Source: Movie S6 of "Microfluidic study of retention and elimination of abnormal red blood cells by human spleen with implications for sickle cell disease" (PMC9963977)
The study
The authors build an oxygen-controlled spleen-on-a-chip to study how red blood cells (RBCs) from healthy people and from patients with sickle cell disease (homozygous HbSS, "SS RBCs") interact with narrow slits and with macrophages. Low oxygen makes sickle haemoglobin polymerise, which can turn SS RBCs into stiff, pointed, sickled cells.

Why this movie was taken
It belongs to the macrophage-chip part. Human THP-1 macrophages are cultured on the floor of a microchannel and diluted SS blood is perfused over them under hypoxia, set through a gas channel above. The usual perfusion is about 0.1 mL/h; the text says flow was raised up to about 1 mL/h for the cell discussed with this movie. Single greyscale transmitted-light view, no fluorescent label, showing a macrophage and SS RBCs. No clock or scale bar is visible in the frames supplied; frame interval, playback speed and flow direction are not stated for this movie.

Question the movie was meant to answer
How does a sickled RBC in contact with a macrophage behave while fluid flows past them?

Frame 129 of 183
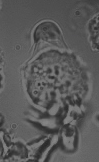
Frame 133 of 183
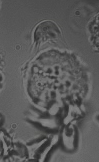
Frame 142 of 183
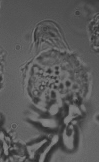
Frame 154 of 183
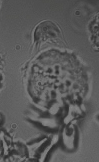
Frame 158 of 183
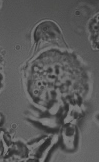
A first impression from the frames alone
The spiculed cell reaches the macrophage through several projections that continue as ridges inside its body. Seen: as focus changes, the dome loses its smooth look and shows fine ridges that run into several tapered, straight projections at its base. The projections are visible over many frames and the cell does not change its distance from the macrophage. Established: HbS fibres can bundle, stiffen a red cell and push out its membrane. Inference: one polymer scaffold may provide several separate contact points, so drag would be shared and rotation resisted. This is the most direct candidate here for how sickling itself could strengthen retention. Actin-ribbed macrophage membrane is the main alternative.

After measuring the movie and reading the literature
Sickled cell beside macrophage shows fine ridges
In one sickled red cell held by one macrophage, refocusing the microscope reveals about six or seven fine lines fanning across the space between them; the paper already pictures this cell and calls them spicules of polymerised haemoglobin, but the movie cannot show what they are made of or whether they hold the cell.

One deoxygenated sickle red cell sits like a dome on one macrophage. Between frames 125 and 158 the focus is changed and brought back, and a fan of fine lines appears at the dome's base. In this single cell the fan is reproducible: halves of the focal plateau agree at r = 0.99, outgoing and returning passes at 0.98. Two inner lines hold position within 0.8 pixel in frames 133-155, though they are less stable at 129-132 and differ in default focus.

The stronger claims do not survive in full. Three tests they need cannot be run on this file: labels for each cell's membrane and actin, a z-stack, and reoxygenation of this cell. A fourth, continuity into the body, came out mostly against: inner lines usually start at the body base, and the two that go further each do so in only one half of the data. Only the right outline runs the full length. The count is about six or seven traced lines, or five to six features if the right-hand pair is one edge with reversed contrast. About half reach the macrophage's halo; no contact is resolved.

The dome stays within about 0.5 pixel of its place relative to the macrophage in default focus. One passing cell moved right to left, so drag is probably sideways. One cell that does not detach cannot show shared load.

The likeliest source of the lines is the sickled cell's own spicules and folds, given hypoxia, the unbroken right edge, and spiky or creased cells in other movies. Macrophage filopodia or an early cup is a serious rival: a macrophage in S13 bears straight, thin filopodia beside a sickled cell, and the lines here spread toward the macrophage. Fairly even spacing leaves some room for optics. None of five other movies repeats the fan, and none offers a fair test.

The source paper prints this cell near the same focal plane as Fig. 3D, described as strongly attached "with its sharp spicules of polymerized HbS protrusion", and says it held at about 1 mL/h. The nearest wider result I could open is a review of work on fibronectin, where polymer growth under hypoxia adds adhesion sites and stops the cell oscillating; the originals were unavailable. What remains new is an approximate count in one cell and an untested idea of load sharing on a macrophage. I score it low.

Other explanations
(a) Macrophage filopodia, ruffle or early phagocytic cup, about 25%. For: S13 shows straight thin filopodia on a macrophage next to a sickled cell; in default focus a left line continues down the macrophage shoulder (to row 60); lines diverge toward the macrophage. Against: no engulfment progresses in the clip; the lines do not visibly move, though the clip's duration is unknown.
(b) Red-cell membrane tethers drawn out under flow, about 7%. For: thin, straight, fanning. Against: several lines are broad and do not change over the clip.
(c) Optical fringes or contrast reversal, about 8% for the inner lines; favoured for the right-hand pair, which fits one edge. For: even spacing, positions less stable at frames 129-132, lines differ in default focus. Against: inner lines fixed to within 0.8 px in 133-155.
(d) Compression or upscaling artefact: unlikely; Fig. 3D shows the same lines more sharply.

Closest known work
Nearest opened: PMC9963977 (source; passages and Fig. 3). Same cell and same reading; it does not count the lines or propose load sharing.
PMC7982466 (review; passages opened): reports Papageorgiou 2018, where HbS polymer growth under hypoxia adds adhesion sites, stops the cell oscillating in flow and fixes it, and reticulocytes adhere through polymer-induced protrusions; and Alapan 2014, where non-deformable sickle cells had multiple adhesion sites and deformable ones a single site. Same: multiple contacts, polymer-driven, restraining motion. Differs: Papageorgiou used fibronectin, not a macrophage. The originals, PMC6156668 and PMC4241514, were tried and not available.
PMC10752522 (passages opened): hypoxia raises SS RBC-macrophage adhesion and retention; the passages I read do not treat spicules as separate contacts.
Left as new: only an approximate count in one cell, and an untested load-sharing idea on a macrophage.

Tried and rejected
Fringes for all lines: disfavoured, not excluded. Fringes for the right-hand pair: accepted. Row-by-row minimum tracing followed only the right edge and failed on oblique lines; replaced by a Hessian tracer after a script error. The second tracer recovers obvious outlines (positive control) but jumps along rims, its threshold (3.0) is just above background p99 (2.4-2.9), and its endpoints differ between halves, so weak ends are uncertain. The 2-px dome shift at 141-150 is a cross-focus mismatch. A grey-level test of haemoglobin in the gap was attempted, but its output was cut off and it is not used.

